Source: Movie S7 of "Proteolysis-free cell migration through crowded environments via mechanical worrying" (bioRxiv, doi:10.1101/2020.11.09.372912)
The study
The authors use 3D light-sheet microscopy to study how rounded, blebbing melanoma cells move through soft, dense collagen gels, and test what PI3K signalling does in these cells. Blebs are rounded bulges of the cell surface.

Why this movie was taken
It is part of the drug tests of PI3K. One melanoma cell (probably the human MV3 line; the caption says only "melanoma cell") expresses GFP-AktPH, a biosensor that reports PI3K products near the cell surface. A low dose (500 nM) of a PI3K inhibitor, in the text one specific for PI3Kα, was added at time 0. Single panel; each frame is a maximum intensity projection. Grey levels are inverted: darker means more biosensor signal. Any surrounding collagen is not shown. The printed clock (MM:SS) runs from 00:00 to 29:30 over 180 frames, about 10 s apart, so there appears to be no pre-drug period. Scale bar 10 µm.

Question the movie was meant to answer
After the inhibitor is added, what happens, if anything, to the level and distribution of the biosensor signal and to the blebs, where on the cell, and when?

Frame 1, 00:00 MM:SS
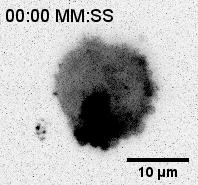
This melanoma cell is rounded and polarised at the moment the drug goes in, with PI3K products apparently concentrated at one pole. PI3K phosphorylates PI(4,5)P2 in the plasma membrane to make PIP3, and phosphatases such as PTEN and SHIP remove it, so the lipid level reflects a running balance. The Akt PH domain binds PIP3 and PI(3,4)P2, drawing GFP from the cytosol to membrane where these lipids are made. Blebs form when actomyosin-driven pressure pushes membrane away from a weakened or detached cortex; actin then regrows beneath it and usually retracts the bulge. In other cells PIP3 can promote actin assembly through Rac and its activators, so PI3K could plausibly influence where blebs form.

Here the biosensor is densest across one lumpy pole of the roughly 16–18 µm cell, whose scalloped edge suggests clustered small blebs. A weaker patch lines an adjacent flank, while the opposite side is smoother and paler, probably mostly unbound cytosolic probe. The pole is saturated and projected through depth, so crowded, folded membrane may add to its signal.

Inhibiting PI3Kα tests whether continued synthesis sustains this polarity. If it does, phosphatases should deplete the lipid and release probe to the cytosol; whether blebs follow is the open question.

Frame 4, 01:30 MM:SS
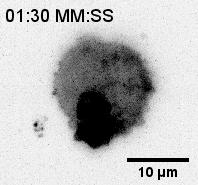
The blebbing pole stays rich in PI3K products and its surface keeps remodelling through the first 90 s, so any early drug effect has not collapsed this polarity. The pole's edge passes from several small lobes to one pointed protrusion at about 01:00, then a blunter bulge by 01:30. That pace fits pressure-driven bleb expansion followed by cortical rebuilding and retraction, although the cortex itself is unlabelled.

The biosensor's intermediate-density shoulder beside the pole thins, mostly after 00:30, leaving a more compact pole with a rounded, sharper inner border. This could be early PIP3 loss where synthesis was weakest, but blebs shifting or retracting in projection would look similar, and there is no pre-drug baseline. The separate flank patch changes shape but persists. The drug may still be reaching the cell, or lipid may be outlasting its synthesis; saturation could hide a partial fall at the pole.

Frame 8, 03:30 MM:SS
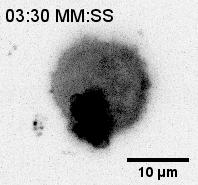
The cell still holds a strong pool of PI3K products at its pole 3.5 min after drug addition, but the weaker enrichment along its flank is already falling. At the pole the pool is rearranged more than lost: the remaining shoulder on the side facing the flank patch retracts, while biosensor-rich lobes extend along the other side; one stands out at 03:00 and has broadened by 03:30. The saturated area rises to about 50 µm² at 02:30 and is back near 46 µm² by 03:30, so shifting blebs explain the shape better than simple PIP3 depletion, although saturation hides any partial drop.

The flank patch is mostly unsaturated and can show loss sooner. Its dense area falls from about 6 µm² at 01:30–02:30 to 1.5 µm² at 03:00, with only a slight return by 03:30. Falling PIP3 synthesis would show first where lipid is sparsest, though folds leaving the projection could contribute.

Lobes and clefts at the pole keep changing within 30 s, so pressure and cortical repair are probably still cycling there, while the rest of the outline stays comparatively smooth.

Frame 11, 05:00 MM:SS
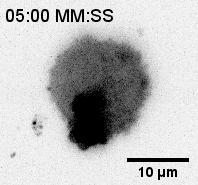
The cell loses its flank enrichment of PI3K products by 05:00, while the polar pool narrows but keeps nearly all its area. The flank patch's dense area drops from about 2.5 µm² at 03:30 to almost nothing by 04:30, and the palest side of the cell gains roughly 5% in probe, as expected if phosphatases are outpacing synthesis and releasing probe to the cytosol. Because the flank signal is unsaturated, this is a clearer sign of lipid loss than any change at the pole.

At the pole the saturated domain narrows by about 0.5–1 µm, from both sides: the lobe toward the pale side draws in mainly by 04:30, and the margin facing the flank follows by 05:00. The domain also extends slightly toward the tip, and its area falls only about 4%, from 46 to 44 µm². Bleb retraction and extension could explain that much, and saturation still hides a partial fall.

Blebbing continues: the pole's tip flattens by 04:30, then a small lobe projects at its opposite corner by 05:00. Pressure and cortical turnover therefore probably persist where lipid remains high.

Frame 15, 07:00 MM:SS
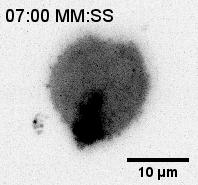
The cell keeps losing PI3K-product-rich membrane, now mainly from the pole's inner end. Between 05:00 and 07:00 that part narrows from about 5.5 µm to 2–4 µm, while the domain nearest the tip stays about 5 µm wide and saturated. The domain pinches into two lobes by 06:30; by 07:00 the inner one is ragged and mottled, so its density is falling as well as its area. Lipid removal outpacing PI3Kα synthesis would explain this, with the tip probably retaining more synthesis or starting with more lipid; retracting folds could contribute.

The cell body becomes slightly denser, as expected if probe returns to the cytosol. The flank patch contracts to a small spot by 06:30 and is diffuse by 07:00, though it has recovered before.

The pole still remodels: its angular tip rounds by 06:30, then a small pointed protrusion emerges by 07:00. That protrusion, like a faint side bulge at 06:30, carries little biosensor, hinting that protrusion continues where PIP3 is low, though thin bulges also hold less probe.

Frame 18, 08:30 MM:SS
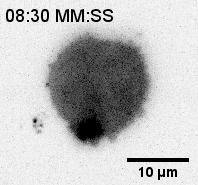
The cell loses the inner half of its PI3K-product domain, leaving a saturated cap about 4–4.5 µm across at the blebbing pole. The inner lobe is still dense though mottled at 07:30, mostly faded by 08:00 and near body level by 08:30, so its visible fall takes about a minute; saturation may have hidden an earlier decline. It fades largely in place instead of sliding toward the tip, favouring local lipid removal and probe release over fold retraction, which could still contribute. The cell body becomes denser and more even, as released cytosolic probe would make it, and the flank patch no longer stands out. The cap also narrows by 08:30, so even the best-supplied membrane is probably losing the balance to phosphatases.

Blebs still form during this loss but become smaller. The pole's bulges stood about 0.8–1.1 µm proud between 05:30 and 07:30; the small pale bulge at the tip at 08:00 and another beside the cap by 08:30 reach about 0.5–0.6 µm. Their low signal supports protrusion where PIP3 is sparse, although thin bulges also contain less probe.

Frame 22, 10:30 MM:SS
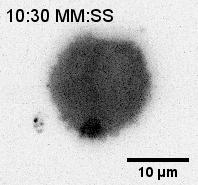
The cell's last strong pool of PI3K products is now losing density as well as area. The polar cap narrows from about 4.5 to 3.5 µm, and its solid saturation gives way to mottled signal, first clearly at 10:00 and further by 10:30. Because the signal is leaving saturation, a real drop in local probe is now visible at the best-supplied membrane. Phosphatases outpacing residual PIP3 synthesis would explain it. This loss is gradual, unlike the inner lobe's collapse within about a minute, so the tip probably keeps some synthesis. The body becomes slightly denser and more even, consistent with more cytosolic probe. A faint flank patch reappears at 09:00 and disperses by 10:00, suggesting at most a brief local burst or membrane fold.

Protrusion at the pole is weaker too. Its outline roughness drops from about 0.4–0.6 µm in the first 8 min to 0.2–0.35 µm, and its reach shortens by about 0.5 µm. Small blebs still start there: a pale nub projects at 10:00 and is gone by 10:30, while a low bulge beside the cap flattens and re-forms. Bleb size is therefore falling in step with the lipid, as if PI3K mainly enlarges blebs; in confined melanoma cells it also maintains large leader blebs (PMC13364714).

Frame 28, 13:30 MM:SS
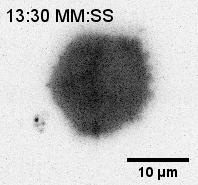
The cell has now lost nearly all of its polar enrichment of PI3K products, about 13 min after the drug. The cap is still dense at 11:00, becomes clearly mottled and paler by 11:30, then fades over the next two minutes to a spot about 1 µm wide, barely above body level. It fades in place with no new dense patch at the surface, so lipid removal and probe release explain it better than movement of the cap. Residual synthesis at the tip has probably fallen too low to offset the phosphatases. The sensor cannot rule out a low remaining PIP3 level against the cytosolic background. A diffuse, rimless denser band begins to show inside the cell body, probably released probe in thicker cytoplasm.

The pole keeps changing shape during this fade: a small point at 11:00, a squared corner standing about 0.7 µm proud at 12:30, then a blunt, smoother end at 13:30. Low bumps of about 0.4–0.5 µm also come and go along the flank, but bumps of that size and frequency were present there earlier. The site of blebbing has therefore not clearly spread; what has changed is that the pole's blebs are smaller.

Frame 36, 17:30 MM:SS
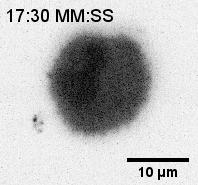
The melanoma cell loses its last polar PI3K-product patch and its surface becomes smoother. The patch appears denser again, about 2 µm across, in the single frame at 14:00; some local synthesis may remain, although a membrane fold could look the same. It is faint by 15:30 and indistinguishable from the body by 17:00.

Small protrusions continue while this last lipid goes. The pole alternates between pointed and squared until about 16:30, and bulges of about 0.6–0.7 µm rise on the flank away from the pole at 14:30 and 16:30. By 17:30 the pole's roughness has fallen again, from about 0.3 to below 0.2 µm. Bleb size has thus dropped in two steps, one as the inner domain collapsed and another as the last patch vanished, so it tracks the lipid fairly closely. That fits PI3K enlarging blebs more than starting them, but one cell without a control cannot prove it.

The denser region in the cell body sharpens and its inner border tilts by about 15°, on the side that was palest at the start. This is probably released probe in thick cytoplasm next to the nucleus, though lipid on an overlying face is possible.

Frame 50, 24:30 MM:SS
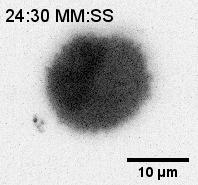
The melanoma cell keeps a nearly round shape without PI3K-product polarity: no saturated cap re-forms during these seven minutes. PI3K inhibition therefore probably still holds, with too little synthesis to rebuild the PIP3 pool against the phosphatases. Low, evenly spread lipid could remain hidden under cytosolic probe.

The denser half of the cell body persists with a diffuse texture, and its border with the paler area hardly turns. That stability fits thick, probe-filled cytoplasm beside the nucleus. A tiny point at the edge of the denser side, present since the drug went in, creeps by nearly 1 µm, so part of the surface is moving slowly.

The cortex still makes small protrusions, mostly where the blebs used to be. Bumps of about 0.4–0.6 µm appear at or beside the former pole at 18:00, 18:30, 20:00–20:30 and 22:00, with only one comparable bump elsewhere. They are smaller than the earlier lobes but about as frequent until 22:30, suggesting that bleb initiation and its location outlast the lipid that accompanied large blebs. A low bulge on the paler side at 24:30 is not yet sustained.

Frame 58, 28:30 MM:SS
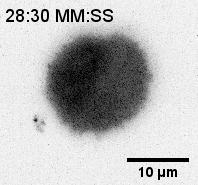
The melanoma cell remains nearly round and without PI3K-product polarity to 28:30, about 11 min after its last polar patch disappeared. No new cap forms, so any remaining synthesis is probably still too weak to outpace the phosphatases. The bulge on the paler side at 24:30 flattens, and a small shoulder beside it at 25:00–26:00 is gone by 28:30. Protrusions at the former pole are now both shallower and rarer than they were before 22:30, so the cortex is active without building lobed, clustered blebs.

The cell body keeps its probe density and its denser half, with no obvious leak from the cell. This argues against membrane rupture as the reason for quieting. Bleaching also explains the earlier cap loss poorly, because the body darkened as the cap faded. So far, large polar blebs shrank as the lipid domain collapsed, while small ones continued at the same place for several more minutes, consistent with PI3K supporting bleb growth more than bleb initiation. Without a control, drug-independent rounding or stress remains possible.

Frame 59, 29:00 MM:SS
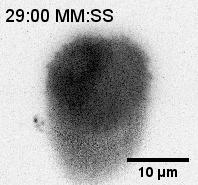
The melanoma cell appears to push out one very large, broad-based shape, but this is most likely the cell caught moving during the scan, not a giant bleb. In this one frame a pale zone extends about 8 µm beyond the former edge, while the opposite outline and the dense cytoplasm barely change. Several features fit part of the optical stack being recorded with the cell displaced. The zone begins nearly as wide as the whole cell and narrows like its own lower outline; it has no neck and no sharp rim; its texture is grainier than the body; and the old margin shows through it as a density step.

The zone is paler than the body and has no PI3K-product-rich rim, so even if it were a real protrusion no large PIP3 pool would be driving it. In a maximum projection such a wide bulge should not look pale from thinness alone. A giant bleb formed by membrane lifting off the cortex, or late membrane failure, cannot be excluded from this frame, but neither is needed. It is therefore weak evidence of any change in the cell's ability to bleb.

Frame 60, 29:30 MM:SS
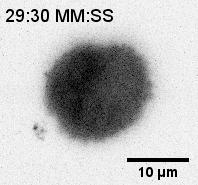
The melanoma cell is again nearly round, about 17 by 15.5 µm, with no giant bulge, no torn edge and no loss of probe. Blebs usually grow over tens of seconds and retract more slowly as the cortex rebuilds, so an 8 µm bulge vanishing within 30 s without residue is implausible. The whole cell and the neighbouring specks have also shifted together by about 1.2 µm, which supports a mechanical displacement of the sample as the cause of the pale shape.

The cell remains without a PI3K-product cap, with its denser cytoplasm beside the probable nucleus and tiny points on opposite flanks. PI3Kα inhibition most simply explains this: PIP3 at the pole fell over about 13–17 min, and the polar blebs became smaller over the same period, with small ones lingering afterwards. Without a control, causation remains unproven.

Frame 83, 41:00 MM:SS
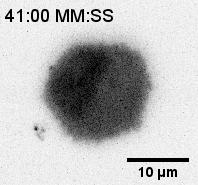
The melanoma cell stays without a PI3K-product cap or lobed blebs to 41:00. More than 20 min after the last polar patch vanished, residual synthesis probably still cannot outpace the phosphatases, with no sign of recovery from the 500 nM dose.

The denser cytoplasm gathers on one side, and its border with the paler area turns by roughly 15° and becomes clearer, with most of the turn by about 33:00. Its diffuse texture and lack of a dense surface rim favour slow repositioning of the nucleus and probe-filled cytoplasm over new lipid, though projection could hide a weakly labelled face. A pale cleft cuts into the dense zone at 30:00 and is gone by 30:30; one frame so soon after the displacement is probably a scan effect.

The cortex still protrudes now and then, mostly on the former blebbing side: a 0.5–0.8 µm bump beside the old pole at 34:00, a small point at the pole itself at 35:30, and low corners nearby at 32:00 and 38:30. The tiny points on opposite flanks persist far too long for typical blebs, one of them since the start, and are perhaps membrane folds or attachments to unseen collagen.

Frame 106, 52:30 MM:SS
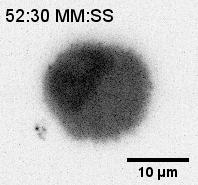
The melanoma cell remains nearly round and without PI3K-product polarity to 52:30, about 35 min after its last polar patch vanished. No cap or lobed bleb cluster returns, so a single 500 nM dose probably still keeps PIP3 synthesis below what the phosphatases remove. The cell body pales by only about 2–5%, so fading of the probe is unlikely to be hiding a recovery.

The main change is internal and slow. The border between the denser cytoplasm and the paler area tilts by roughly 10–15°, mostly after 45:00, and the dense zone withdraws from its lower end and becomes more compact. The point beside the dense zone creeps by nearly 1 µm in the same sense, while the point on the opposite flank stays in place. The contents are therefore turning together with part of the surface, either because the cell rolls about an oblique axis or because the cortex flows unevenly.

The cortex keeps making low, brief corners at and beside the former pole, at 42:00, 43:30, 47:30 and 48:30, each about 0.4–0.5 µm. Small protrusive activity thus persists at its original site without PIP3 enrichment.

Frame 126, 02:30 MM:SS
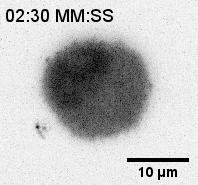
The melanoma cell stays nearly round and without PI3K-product polarity past the first hour: the printed clock has rolled over, so 02:30 is 62:30 after the drug. No cap or lobed bleb cluster rebuilds about 45 min after the last polar patch vanished, so residual synthesis probably still cannot outpace the phosphatases.

The whole cell pales slightly, by about 3% in both the dense and the pale half, and the contrast between them is unchanged. An even loss like this fits modest bleaching better than lipid disappearing from one face. The dense zone's border rocks back by several degrees until about 60:00 and then returns, and by 62:30 it bends inward, separating an upper dense area from a side one. Slow, not strictly one-way repositioning of the probable nucleus against probe-filled cytoplasm fits this.

The cortex makes occasional small shape changes on the former blebbing side: a bump at the old pole at 54:00, a corner beside it at 56:00 that is rounded off by 57:30, and another low point at 59:30. The tiny flank points remain close to their earlier positions, still favouring persistent folds or attachments over blebs.

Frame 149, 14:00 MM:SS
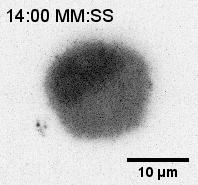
The melanoma cell remains without PI3K-product polarity to 74 min after the drug, nearly an hour after its last polar patch vanished. It rebuilds neither a dense cap nor a lobed bleb cluster, so PIP3 synthesis probably still falls short of removal by phosphatases.

The dense cytoplasm rejoins from its two parts into one band with a straighter inner border by 66:30–68:00. That border tilts by roughly 15°, nearly all of it before about 70:00, then holds to 74:00, and the band reaches further over the upper side. The texture stays diffuse, without a surface rim, so slow nuclear and cytoplasmic repositioning is still likelier than new lipid. The cell as a whole keeps paling, by about 3% in the dense half and 7% in the pale half, which bleaching would explain; the bending and straightening of the border is a separate change in shape.

The point beside the dense zone creeps about 1 µm along the edge in the same sense as the tilt, mostly after 70:00, while the opposite point barely moves. Unequal movement argues against simple whole-cell rotation in the image plane. A bump of about 0.6 µm rises briefly on the upper edge at 64:00, well away from the former pole.

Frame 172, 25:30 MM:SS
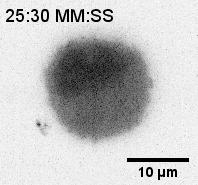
The melanoma cell stays without PI3K-product polarity to 85:30 after the drug: it rebuilds no cap and no lobed bleb cluster, so PIP3 synthesis probably remains too weak to outpace removal.

The dense cytoplasm keeps turning in the same direction, its inner border flattening by roughly 15°, mostly after 80:00. The dense and pale halves both lose about 4% of their probe signal while the contrast between them holds, so the slight paling is probably bleaching and not probe leaving one region. The point beside the dense zone appears to creep a further 3 µm or so along the edge with this turn, although it becomes fainter, while the opposite point stays nearly fixed. The cell may be rolling about an oblique axis near the fixed point, or its cortex may be flowing unevenly.

Shallow corners beside the former pole, clearest at 80:00–81:00, are rounded by 81:30, so the cortex still makes brief shape changes without sustained blebbing.

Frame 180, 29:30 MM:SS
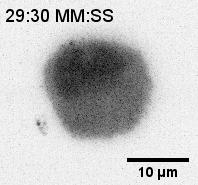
The melanoma cell ends the recording 89:30 after the drug with no PI3K-product cap and no lobed bleb cluster rebuilt. PIP3 synthesis therefore probably stays below removal for over 70 min after the last polar patch vanished. Gradual paling of the whole cell, about 13–20% since 28:30, is probably bleaching and is too small to hide a cap like the original.

The cortex still reshapes slightly: the flank below the dense zone straightens by less than 1 µm, intermittently from 27:00 and most clearly by 29:30, making the outline more angular. Mild cortical tension or collagen contact could do this; no bleb forms there. The dense cytoplasm's border stops turning, so the slow rolling has at least paused.

Overall, the pole's PI3K products fell over roughly 5–17 min, after the weaker flank enrichment had gone, and polar blebs shrank over the same period, chiefly at 8–9 min and again by 17:30. Small protrusions went on mostly at the former pole, becoming rarer after about 22:30. That pattern supports PI3Kα enlarging blebs more than starting or placing them, but one cell without a control or pre-drug baseline cannot establish cause.

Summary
This melanoma cell begins with PI3K products concentrated at one blebbing pole and a weaker patch along one flank. PI3K makes PIP3 while phosphatases remove it, so the pool lasts only while synthesis keeps pace. The flank patch fades first, mostly by 03:00–05:00, while the saturated pole mainly remodels. After 05:00 the polar domain shrinks from 44 to 30 µm² by 07:00; its inner half fades within about a minute by 08:30, leaving a 4–4.5 µm cap. The cap becomes mottled at 10:00–10:30, nearly disappears by 13:30 and is gone by 17:00. The initially palest side gains about a third in probe by 10:00, consistent with release to the cytosol. Polar blebs become smaller as the lipid goes, in steps at 8–9 min and by 17:30. Small bumps continue, mostly at or beside the old pole, about as often until 22:30 and then less often. No cap returns by 89:30 (the clock restarts at one hour; frames are 30 s apart). Meanwhile the denser cytoplasm slowly turns, and from about 50 min the whole cell pales modestly, probably by bleaching. The pale bulge at 29:00 was probably a motion artefact.

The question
After the inhibitor, flank enrichment is lost by about 05:00, and the polar PI3K-product pool shrinks from then, is nearly lost by 13:30 and gone by 17:00, without reappearing elsewhere; frames 00:00, 08:30 and 24:30 show this. Blebs at the same pole shrink over the same minutes: bulges of 0.8–1.1 µm at 05:30–07:30 give way to about 0.5–0.7 µm, and the pole's roughness falls from about 0.5 to 0.3 and then below 0.2 µm. Small protrusions are not abolished and stay biased to the former pole; 20:00 and 35:30 show examples. This supports PI3Kα sustaining lipid polarity and bleb size more than bleb initiation or placement. It does not prove cause: there is one cell, no vehicle control and no pre-drug baseline. An untreated polarised cell in the same study (Movie S5) keeps its enriched, blebbing end throughout, but it is a different cell shown as a rendering. Early saturation hides partial loss, projection hides blebs along the viewing axis, and 30 s sampling misses short blebs.

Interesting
1. The domain's inner half falls from saturation to body level within about a minute, whereas the tip cap takes about three. A denser patch at 14:00 lasts one frame. The tip may have more synthesis, positive feedback or less phosphatase; retracting folds could contribute. Confidence is moderate for the difference, low for the cause. Unsaturated imaging with a membrane marker, plus PTEN or SHIP perturbation, would test it.

2. Bleb size falls with the lipid, yet small, pale protrusions keep starting at the old pole. PI3K may enlarge blebs, perhaps through Rac-driven actin assembly, while another cue sets where they begin; in confined melanoma cells PI3K likewise maintains large leader blebs (PMC13364714). Confidence is moderate for the size drop and location, low for mechanism. Counting bleb volumes in 3D with actin and Rac sensors during inhibition and washout, with vehicle controls, would test it.

3. The dense cytoplasm's border turns by about 45–50° between 17:30 and 85:30, not always steadily. One surface point, present from the start, creeps the same way while another stays fixed. The cell may roll about an oblique axis, or its cortex may flow unevenly. Confidence is moderate for turning, low for mechanism. Labelling nucleus, cortex and collagen in full 3D would test it.

